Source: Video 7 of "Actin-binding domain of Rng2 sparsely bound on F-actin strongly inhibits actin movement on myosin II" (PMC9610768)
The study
The authors use purified proteins to test whether Rng2CHD, the actin-binding domain of the fission yeast IQGAP protein Rng2, affects the structure of actin filaments and their movement by myosin motors. No cells are filmed.

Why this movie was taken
It is an in vitro motility assay with myosin V, one of several motors tested. Recombinant myosin V HMM (a motor fragment made in insect cells; called mouse in the caption, human in the methods) is attached to glass by an antibody. Rabbit skeletal muscle actin filaments, labelled with rhodamine phalloidin, lie on this surface in buffer with 2 mM ATP. The white lines are the fluorescent actin filaments; the motors and Rng2CHD are not visible. Left panel: no Rng2CHD. Right panel: 330 nM Rng2CHD. The two panels are separate fields. Scale bars 10 µm. Playing speed is given as 1×; the methods state 0.5 frames per second for myosin V assays, but no clock is printed, so the frame interval is uncertain.

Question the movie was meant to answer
How do actin filaments behave on a myosin V surface with and without Rng2CHD?

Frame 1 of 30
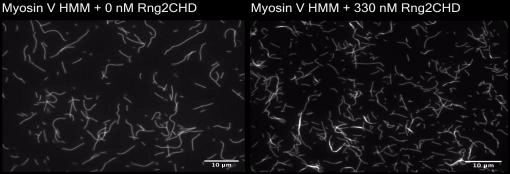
The motors here are double-headed myosin V fragments held on the glass by antibody, and the tracks are actin filaments stabilised and lit by rhodamine phalloidin. Each head binds actin, releases phosphate and ADP as its lever arm swings, and lets go when new ATP binds. Myosin V normally walks toward the barbed end, so a fixed motor should push its filament along with the pointed end leading. Its heads spend most of their cycle bound to actin, so a few motors can hold and move a filament, and 2 mM ATP should not limit them.

The experiment asks whether Rng2CHD, which binds along actin, changes this gliding. It could hinder head binding, alter the filament's structure, or crosslink filaments; an effect on one myosin need not extend to another.

At the start, filaments in both fields lie in focus along the surface, consistent with capture by motors, though one frame cannot show movement. Without Rng2CHD they are mostly separate and evenly faint. With 330 nM, many are shorter and more crowded, and some stretches are clearly brighter, as in the close-up, where thin filaments splay from a thick segment. This probably reflects bundling by Rng2CHD, but chance overlap at higher density could contribute.

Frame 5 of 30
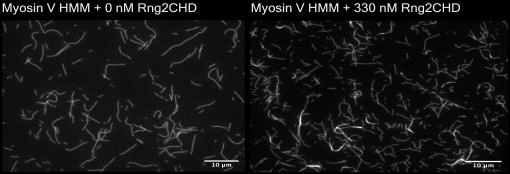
Filaments now glide in both fields, so myosin V is still converting ATP hydrolysis into movement with 330 nM Rng2CHD present. Without Rng2CHD, separate filaments slip along their own length and gradually change their crossings, by roughly a micrometre or less in the clearer examples. These small, frame-by-frame advances fit slow, firmly holding motors. With Rng2CHD, many thin filaments also shift and bend. In the close-up, the tangled group loosens and rearranges around its crossing point, while strands at the lower end of the thick segment change their splay.

The thick segment stays bright but is not parked: it slides along its own axis toward its thin upper arm by about 0.8 µm, much like a single filament. Probably its filaments are held together by Rng2CHD and enough of them share one polarity for the motors to push the group one way, though polarity cannot be seen. Staying together while moving favours bundling over chance overlap. Rng2CHD clearly does not stop movement here, but whether it slows myosin V needs filaments tracked for longer.

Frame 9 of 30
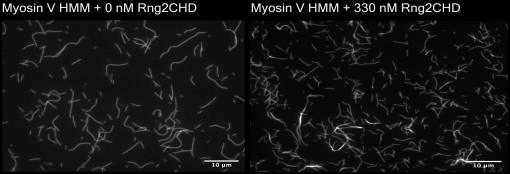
Myosin V keeps pushing actin lengthwise in both fields, and the control now shows well how the motors steer it. In the crowded group of filaments without Rng2CHD, several filaments withdraw their trailing ends by about a micrometre while their bodies curve around the same bend and fan out as separate strands, so each rear follows the path taken by its front. This is expected when many fixed heads hold a filament along its length and only the free leading tip can swing to a new motor. A short filament nearby also advances and turns, probably because fewer motors constrain it.

These control filaments overlap brightly and then separate, so brightness alone is not proof of crosslinking. With Rng2CHD, thin filaments continue to shift. The thick upright segment glides on by about 0.7 µm, and its thin arm lengthens beyond the upper bend as its leading part threads through. In the hooked group, the rear arm of the curved bright strand thins and shortens toward its bend, probably because motors pull that strand along its own path, while the upper junction and a bright straight bar stay put. Assemblies thus travel or stay fixed, perhaps depending on how their filaments are oriented. No difference in speed can be judged yet.

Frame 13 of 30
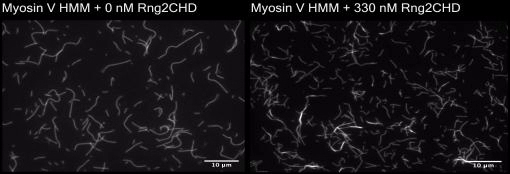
Myosin V keeps driving filaments without Rng2CHD, and how well each one is steered depends on how firmly it is held. One short filament tilts through tens of degrees while moving only about a micrometre, as if pivoting on one or a few motors. Longer filaments change shape mainly near their ends: one bows into an arc, while the crowded group spreads into more distinct strands. Next to it, the outer end of a strongly curved filament creeps outward while a hook becomes clearer at its inner end. Which end leads is uncertain because of the overlaps. Clear end displacements are about a micrometre over four frames, or roughly 0.1 µm/s if 0.5 frames per second applies here.

With Rng2CHD, thin filaments also keep rearranging. The thick upright segment still slides toward its arm, now by only about 0.4 µm, and a first kink forms toward its rear. Probably the rear is pushed in faster than the front advances, so the assembly buckles. The curved strand of the hooked group shows something similar: its front half bows sideways near the junction while its rear end keeps withdrawing, as expected if motors push a strand whose tip is blocked.

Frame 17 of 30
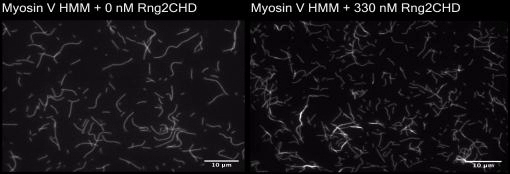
Myosin V continues to move filaments at a fairly steady pace, and the control shows how attachment along a filament decides between threading and pivoting. The long separate filament advances about 0.7 µm, drawing its hooked rear end around the bend until it lies nearly straight. A C-shaped filament likewise pulls its rear about a micrometre into its curve while its other end advances, fitting many motors confining each body to its own track. One short filament instead swings from steep to nearly level almost in place, probably pivoting on one or a few motors.

Near the crowded group, a small loop opens into a zigzag. Probably motors are pulling parts of the filament, or of overlapping filaments, in different directions, since the strands cannot be fully separated.

With Rng2CHD, thin filaments still rearrange. The thick upright segment creeps forward by about 0.3 µm while its kink sharpens, and its arm grows by nearly a micrometre, so the leading filaments keep advancing while the rear folds. In the hooked group, the rear arm of the curved strand is drawn most of the way into its bend, and its bowed front half straightens. Probably the strand is gliding around its own curve rather than being torn open.

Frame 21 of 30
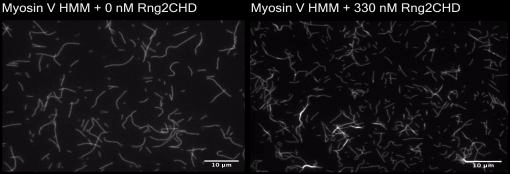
Myosin V still gives steady, track-guided gliding without Rng2CHD. An S-shaped filament withdraws its upper end by about a micrometre while its lower tip creeps forward and turns sideways into a foot; the old bends mostly stay put as the filament threads through them. A long filament likewise pulls its end around a bend and becomes nearly straight, while a short separate filament comes to lie over that end like a hook. These gradual advances match the earlier displacement of about a micrometre per four frames. Short filaments mostly glide lengthwise too, turning little, but a few swing from upright to oblique, probably around few motors. One hooked filament scarcely moves, so immobility also occurs without Rng2CHD, perhaps through inactive motors or surface sticking.

With Rng2CHD, thin filaments keep shifting. The thick upright segment glides another 0.6 µm or so toward its lengthening arm. The curved strand of the hooked group brings its rear end around the bend, so the rounded lower bend disappears and a straighter bright strand remains, while the group's upper junction stays bright and in place. Crosslinks, overlap or opposed filament polarity could hold that junction. The moving assemblies show that joining filaments does not by itself stop myosin V.

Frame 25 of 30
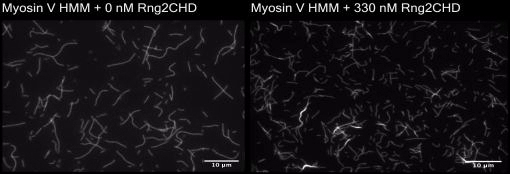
Myosin V keeps threading filaments along their own paths, and without Rng2CHD it also drives neighbouring filaments over and off one another. The long wavy filament withdraws its far end by roughly a micrometre while its other end reaches and crosses an upright neighbour, with its bends largely kept. Beside the X-shaped crossing, a short filament that had lain separately next to the long one rides over its end, lines up with it, and is then left behind as the long filament glides on, opening a gap. Two filaments joined end to end near another crossing also slide apart. A piece of about 1 µm leaves the foot of a third group and swings level; it too was probably a separate short filament lying on its neighbour. These gaps look like breaks, but contact and parting of separate filaments explains them better. One short filament turns past upright to the opposite slant, fitting pivoting on few motors.

With Rng2CHD, thin filaments still rearrange. The thick segment moves on by only about 0.3 µm and its rear folds into a clear S-shaped kink while loose strands shorten below it. Motors probably keep feeding the rear forward faster than the front can clear, which loads the probable bundle without dispersing it. The straightened strand of the hooked group begins to extend its front past the junction.

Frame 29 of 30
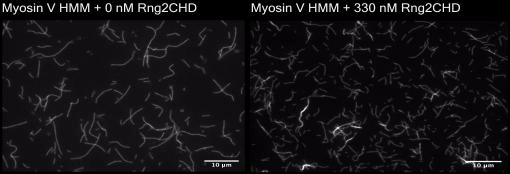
Myosin V still threads long filaments along their tracks without Rng2CHD, while short filaments meet and part around them. What looks like one short filament bent to nearly a right angle is two short filaments touching end to end; their arms come apart within a few frames, shift separately and come close again. Two short filaments nearby likewise meet end to end as an apparent elbow. Touching filaments can therefore mimic both a sharp bend and its breakage, and no clear snapping of a single filament is seen.

The long arm of the X-shaped crossing draws in its rear by about a micrometre while its opposite tip creeps forward and bends aside. A C-shaped end near the crowded group is pulled almost straight. A short filament swings from oblique to level, probably around few motors.

With Rng2CHD, thin filaments keep moving. The thick segment advances about 0.5 µm with its S-shaped kink behind it, and its arm reaches farther out. The bright strand released from the hooked group pushes its front onward and turns it aside, while the group's upper junction stays fixed. Thus 330 nM does not block myosin V gliding of single filaments or of some probable bundles, though a modest slowing is not excluded.

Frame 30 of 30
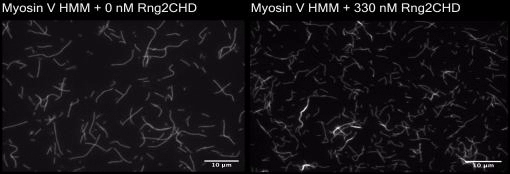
Myosin V continues its slow advance to the end. In this single interval, long control filaments move by no more than a few tenths of a micrometre and largely keep their bends. One pushes its tip slightly farther across the group of upright filaments, and the wavy filament's free end turns a little while its body holds its track. These small steps fit the earlier estimate of about 0.1 µm/s, if 0.5 frames per second applies; a related myosin-5B fragment moved actin at 0.16 µm/s in 1 mM ATP [PMC6726715].

Loosely held actin changes more abruptly. A short filament lying beside the end of a curved one lines up with it, so the pair looks like one hook, and the free upper end of the hairpin-shaped filament bends over, as it did a few frames earlier. Beside the hairpin, a straight filament parts from a small mobile piece that had been touching its end. Thermal motion around few motor attachments probably contributes.

With Rng2CHD, thin filaments shift slightly, the thick segment keeps its kink and the hooked group's junction persists. Over the movie, isolated short filaments covered about 0.15 µm per frame with Rng2CHD and about 0.20 µm without. The movie therefore supports continued myosin V gliding at 330 nM, with a possible modest slowing that one field cannot establish.

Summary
Myosin V heads fixed to the glass use ATP to push actin lengthwise, and this gliding continued in both fields from frame 1 to frame 30, about 58 s if the stated 0.5 frames per second applies. Without Rng2CHD, filaments advanced about 0.8–1 µm per four frames (8 s, roughly 0.1 µm/s), with rears following fronts through bends, as expected when many heads hold each filament. Most short filaments also moved lengthwise; some swung in place (frames 13–29, about 24–56 s), probably on few motors. Apparent end losses between frames 21 and 30 (about 40–58 s) are best explained by separate filaments touching and parting.

With 330 nM Rng2CHD, thin filaments kept gliding and bending. A thick bundle-like segment slid along its own axis by about 3.6 µm between frames 1 and 29, its thin arm growing ahead while loose strands were drawn in behind and its rear kinked. A curved bright strand in the hooked group drew its rear around its bend (frames 9–21, about 16–40 s) and then extended past the junction. That junction and a bright bar beside it stayed nearly in place. Motors thus probably carry some associated filaments as a unit, while other assemblies resist.

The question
On myosin V, actin filaments glide without Rng2CHD and keep gliding with 330 nM Rng2CHD. The movie answers that part clearly: thin filaments and even the thick segment take new positions throughout. This contrasts with the paper's companion movie on a muscle myosin II fragment, where filaments with 200 nM Rng2CHD hardly change place. Equal speed is not shown. Isolated short filaments covered about 0.15 µm per frame with Rng2CHD and about 0.20 µm without, a modest difference that depends partly on how filaments are picked out and could reflect crowding, filament length or a separate preparation. One field per condition, an uncertain frame interval and invisible Rng2CHD cannot establish a true slowing, occupancy or reproducibility.

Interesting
1. The thick segment glides at about 0.13 µm per frame, close to single filaments, yet kinks from about frame 11 onward, while the bar and bright junction hardly move. Filaments of shared polarity may travel together and buckle when the front is slowed, whereas mixed polarity or sticking may hold the others. Confidence is high for the motion, low for the cause. Test with polarity-marked actin and labelled Rng2CHD.

2. Isolated short filaments with Rng2CHD seem slower and turn less (about 6° against 10° per four frames). Rng2CHD might stiffen filaments or alter motor attachment, or motor density may differ between chambers. Confidence is low to moderate. Test with length-matched filaments in the same chamber before and after Rng2CHD is added, and over several concentrations.

3. Filaments with Rng2CHD are shorter and more numerous already at frame 1: about one in ten isolated filaments exceeds 4 µm, against about one in three without. This could reflect handling, different loading, or an effect of Rng2CHD on breakage or capture. Confidence is high for the difference between these fields, low for the cause. Test by measuring lengths from one actin stock before and after Rng2CHD addition, with and without motors, in replicate chambers.

